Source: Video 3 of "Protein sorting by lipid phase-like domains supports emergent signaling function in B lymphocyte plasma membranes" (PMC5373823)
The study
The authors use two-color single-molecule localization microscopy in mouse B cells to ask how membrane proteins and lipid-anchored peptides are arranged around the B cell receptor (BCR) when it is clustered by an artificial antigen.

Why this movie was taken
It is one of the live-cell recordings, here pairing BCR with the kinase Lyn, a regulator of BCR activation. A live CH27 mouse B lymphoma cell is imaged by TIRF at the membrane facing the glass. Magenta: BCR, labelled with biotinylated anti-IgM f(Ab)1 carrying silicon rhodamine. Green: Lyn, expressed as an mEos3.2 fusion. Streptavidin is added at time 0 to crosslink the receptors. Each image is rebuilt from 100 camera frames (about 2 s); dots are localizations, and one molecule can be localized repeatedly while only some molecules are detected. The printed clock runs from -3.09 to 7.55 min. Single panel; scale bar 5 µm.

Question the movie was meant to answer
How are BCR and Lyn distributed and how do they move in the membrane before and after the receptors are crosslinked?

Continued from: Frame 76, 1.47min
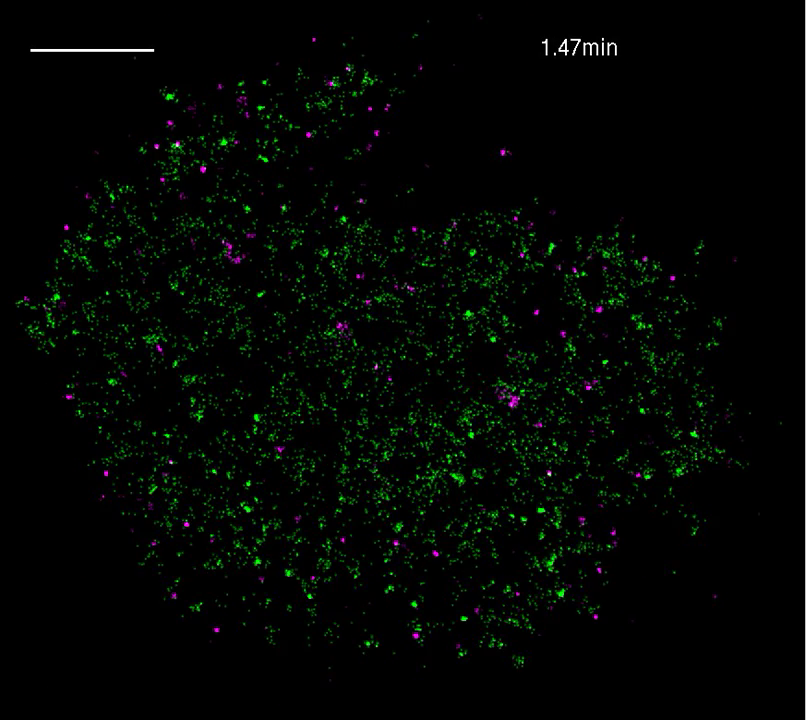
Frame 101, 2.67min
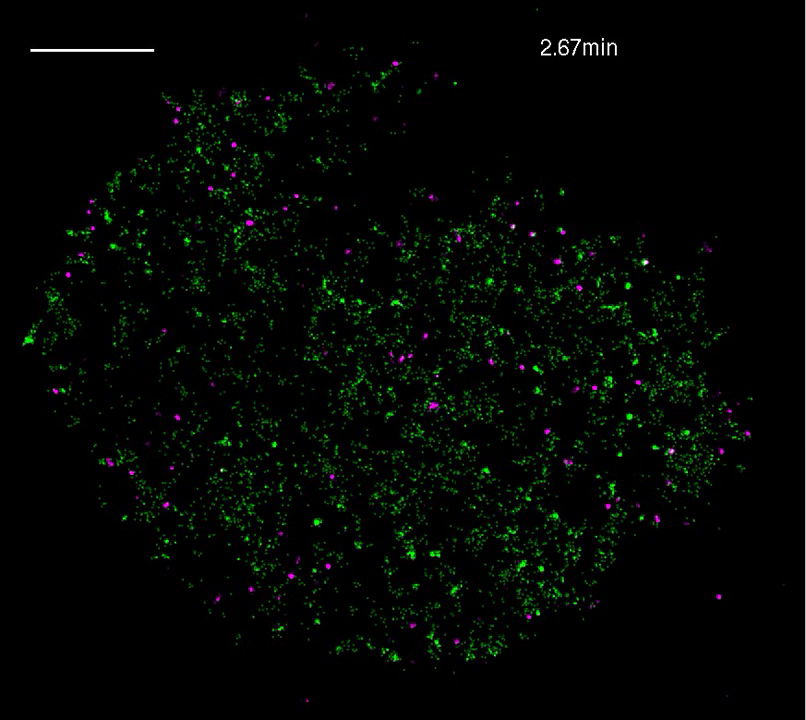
Most detected receptors are now nearly immobile, as expected of crosslinked BCR. Between images 2 s apart, more than half of the small tight BCR puncta reappear within 0.1 µm, usually within about 0.04 µm, compared with 8% at rest. Some can be followed in place for close to a minute, drifting only 0.2–0.3 µm, among them one well inside the cell. This fits receptors slowed more than tenfold, and such persistence cannot come from brief SiR emission. Loose patches are now rare. The puncta remain scattered, with no cap or progressive coarsening, which fits many small oligomers.

Lyn keeps its large dispersed pool alongside about 40 tight puncta per image, some 50% more than at rest and steady over the interval. A few overlap BCR, including near the upper and right margins of the right half, but about 95% do not. Averaged over all BCR puncta, Lyn is about 4 times denser within 0.1 µm than farther out, compared with about 2 times at rest. Part of this is probably cross-talk between the labels, since the membrane probes PM and TM imaged with BCR in other cells reach 2.7–3. The remainder suggests modest Lyn enrichment. In earlier work on these cells, Lyn was recruited soon after streptavidin, in stays decaying over about 0.7 s [PMC4467025].

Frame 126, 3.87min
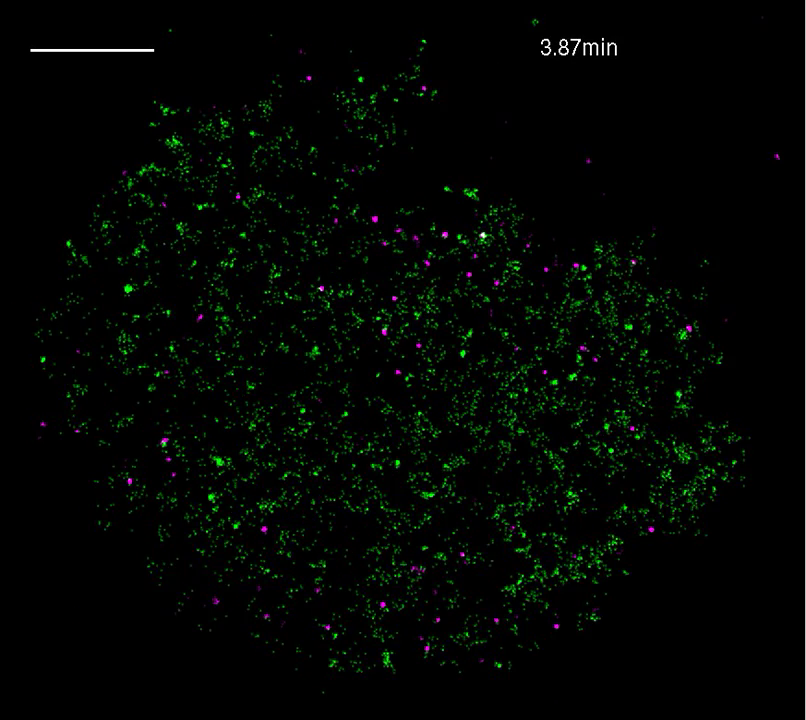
The crosslinked receptors have settled into a nearly immobile, dispersed state. Over these 72 s BCR still forms small tight puncta without coarsening or capping, and 57–60% of them reappear within 0.1 µm from one image to the next; occasional looser patches show that slowing is not uniform. One punctum at the upper right margin has held within about 0.3 µm since 1.71 min, lasting until 3.54 min. Label on the glass recurs less often than BCR on the cell, so short SiR emission does not explain the confinement. Four-site streptavidin probably builds small oligomers, with drag, crowding and the actin cortex limiting their merging. Detected puncta decline gently, from about 70 to under 60 per image, which bleaching could explain, so endocytosis is neither shown nor excluded.

Lyn keeps its broad pool and about 40 scattered tight puncta. BCR overlaps a few, now including one at the upper margin of the right half, but individual overlaps come and go at different sites, while the BCR puncta themselves stay. This fits weak or transient Lyn enrichment at lasting receptor clusters better than stable trapping.

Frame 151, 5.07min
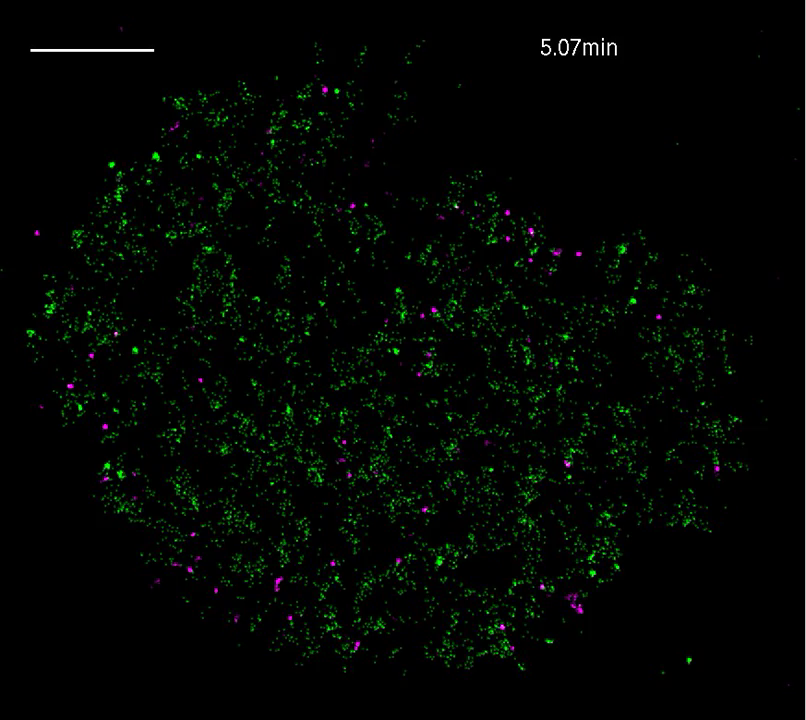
The crosslinked receptors hold their nearly immobile, dispersed state, with no capping or sustained coarsening over these 72 s. BCR puncta stay mostly small, though looser patches still come and go, one of them now near the lower-right margin. Linking therefore still looks uneven.

BCR recurs along the upper margin of the right half in every image, partly because individual puncta there stay in place. Over the cell, the outer micrometre holds about twice the BCR of the deep interior, compared with about four times at rest, so the marginal bias survives in weakened form. Slowing receptors where they happen to be would preserve part of it. Interior puncta are anchored too: one remains within about 0.3 µm from 4.22 min to the present. Another, in the upper interior, holds its place from 4.59 to 4.98 min while Lyn collects on it only from 4.91 min. That is what Lyn visiting a lasting receptor cluster would look like, although one event could be chance.

Lyn otherwise keeps its broad pool, and its tight puncta have eased from about 40 to about 33 per image. PM and TM in other cells fall well below their resting numbers, so Lyn's puncta are not simply a property of the label. The footprint neither spreads nor contracts appreciably, and Lyn marks fine processes on the upper lobe.

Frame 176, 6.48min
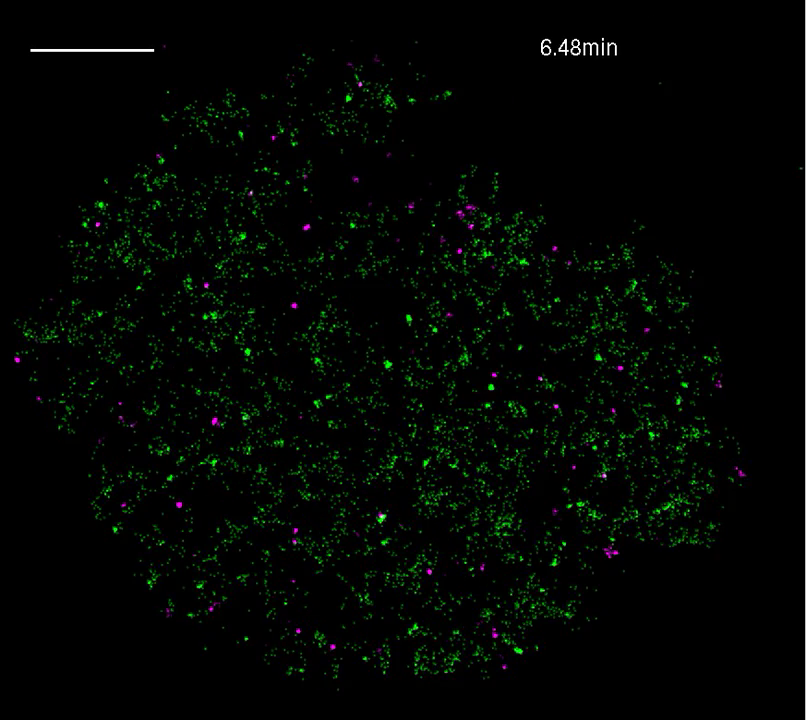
The crosslinked receptors keep their nearly immobile, dispersed state over these 85 s. BCR still forms mostly small, tight puncta, without coarsening or capping, and more than half reappear in place between images. Their number has slipped to about 43 per image, which bleaching or slow uptake could explain. BCR keeps recurring at the upper margin of the right half and near the lower-right notch, where a looser patch now lies, so receptors probably still differ in mobility.

Lyn's tight puncta are back near their resting number, about 29 per image, so the excess that followed streptavidin has largely faded. Two Lyn–BCR contacts show the likely pattern. At 5.62 min Lyn sits on a BCR punctum that stays fixed in the images before and after, so the Lyn visit lasted no more than about 4 s. In the lower interior, a BCR punctum with slight Lyn contact stays put from 6.03 to 6.18 min. After an 18 s gap, BCR with much more Lyn lies about 1 µm away, and whether it is the same cluster is uncertain. Brief Lyn visits to BCR oligomers would explain this, though chance overlap or fluorophore blinking remains possible.

Lyn is now sparser across the base of the upper lobe. Membrane there has probably lifted partly from the glass, since the lobe tip remains labelled.

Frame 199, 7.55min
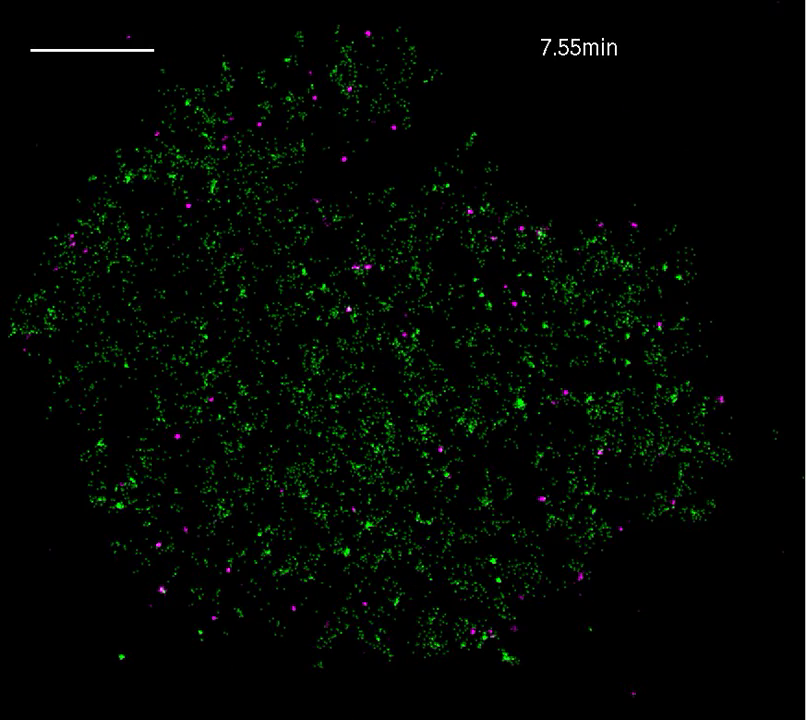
The crosslinked receptors end the movie nearly immobile and dispersed. Over these 64 s BCR still forms mostly small, tight puncta, about 41 per image, without capping or progressive coarsening. Since 1.5 min their number has fallen by about 40%, slowly enough for bleaching or gradual uptake. Looser BCR patches recur near the lower-right margin around 7.1–7.3 min, so linking probably remains uneven.

The BCR of the lower-interior contact stays within about 0.1 µm for all five images from 6.48 to 6.62 min, while Lyn is strong only in the first and returns weakly in the fourth; no BCR recurs there after the next gap. A fixed receptor oligomer exchanging faster-moving Lyn would fit, though blinking could also remove the Lyn signal. Other close overlaps now lie in the upper interior and near the lower-left margin, while nearly all Lyn puncta lie away from visible BCR and Lyn keeps its broad pool. No lasting, general recruitment is obvious by eye. Averaged over all BCR puncta, however, Lyn remains about 4 times denser within 0.1 µm than farther out, compared with about 3 for PM and TM, so a weak enrichment probably persists.

Lyn has refilled much of the upper-lobe base, so any lifting there was partial and reversible; the side facing the cleft remains sparse.

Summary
In B cells, antigen clusters the BCR (surface IgM with Igα/Igβ), and Lyn, anchored in the inner leaflet by lipids, phosphorylates its ITAMs to recruit Syk. From -3.09 to about -0.8 min, unlinked BCR formed loose, mobile patches, denser toward the cell margin; only 8% reappeared within 0.1 µm after 2 s. Lyn was mostly dispersed, with a few compact, wandering concentrations largely lacking BCR.

After streptavidin at 0 min, BCR still moved as at rest for about 10 s, then nearly stopped: 25% of patches stayed within 0.1 µm by 0.6 min, 43% near 1 min and over half from 1.7 min. The patches tightened into small puncta, some holding their place for a minute or more. Receptors linked into small oligomers and slowed by drag or cortical actin would give this. Detections fell about 70% by 1 min, mostly in the first 0.7 min, as did label on the glass, so the SiR label is the likelier cause than receptor loss. Lyn's broad concentrations became scarce while its tight puncta rose to about 40 per image, from 27 at rest, between 1.5 and 4 min, then returned to the resting number. Receptors neither capped nor coarsened, and the footprint stayed broadly stable. Signalling itself was not reported.

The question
Largely. BCR is dispersed in loose, strongly margin-biased patches before crosslinking (-3.09, -2.25, -1.24 min) and in scattered, tight puncta with a weaker marginal bias afterwards (2.67, 7.55 min). Its motion changes clearly: mobile before, nearly immobile after, with the switch spread over about 0.3–1.5 min.

Lyn is broadly dispersed in both states and keeps reshuffling; under 10% of its puncta recur in place after 2 s. It visits fixed BCR puncta briefly (4.91–4.98, 5.62, 6.48 min). Averaged over BCR puncta, Lyn within 0.1 µm rises from about 2 to 4 times its surrounding density, compared with 3 for the membrane probes PM and TM, so a modest enrichment is likely but partly confounded by cross-talk. Earlier work on these cells found weak association at rest and transient recruitment after streptavidin [PMC4467025]. Single-molecule tracks from the raw localizations would settle its strength.

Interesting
1. BCR favours the margin about fourfold at rest, and still two- to threefold after crosslinking, while Lyn is more prominent in the interior. Receptors may concentrate in ruffled edges, or anti-IgM may reach the tightly apposed membrane poorly. The pattern is clear, its cause uncertain. A genetically tagged BCR, or labelling before plating, would separate these.

2. Compact Lyn structures wander before crosslinking, some pausing and shifting up to 2 µm, mostly without BCR, and become scarce within a minute of streptavidin. PM and TM show the same loss, so it is not specific to Lyn. They may be endosomes or moving membrane folds. Confidence is moderate that they are mobile structures, low on identity. Faster imaging with Rab11 or a membrane dye, with and without nocodazole, would test this.

3. Lyn's tight puncta rise by about half at 1.5–4 min, most away from visible BCR, while those of PM and TM fall. Lyn may be held briefly at undetected receptors or other signalling partners. Confidence is moderate, since each probe was seen in one cell. Track Lyn with denser BCR labelling, biotin-blocked streptavidin as a control, and kinase-inhibited cells.

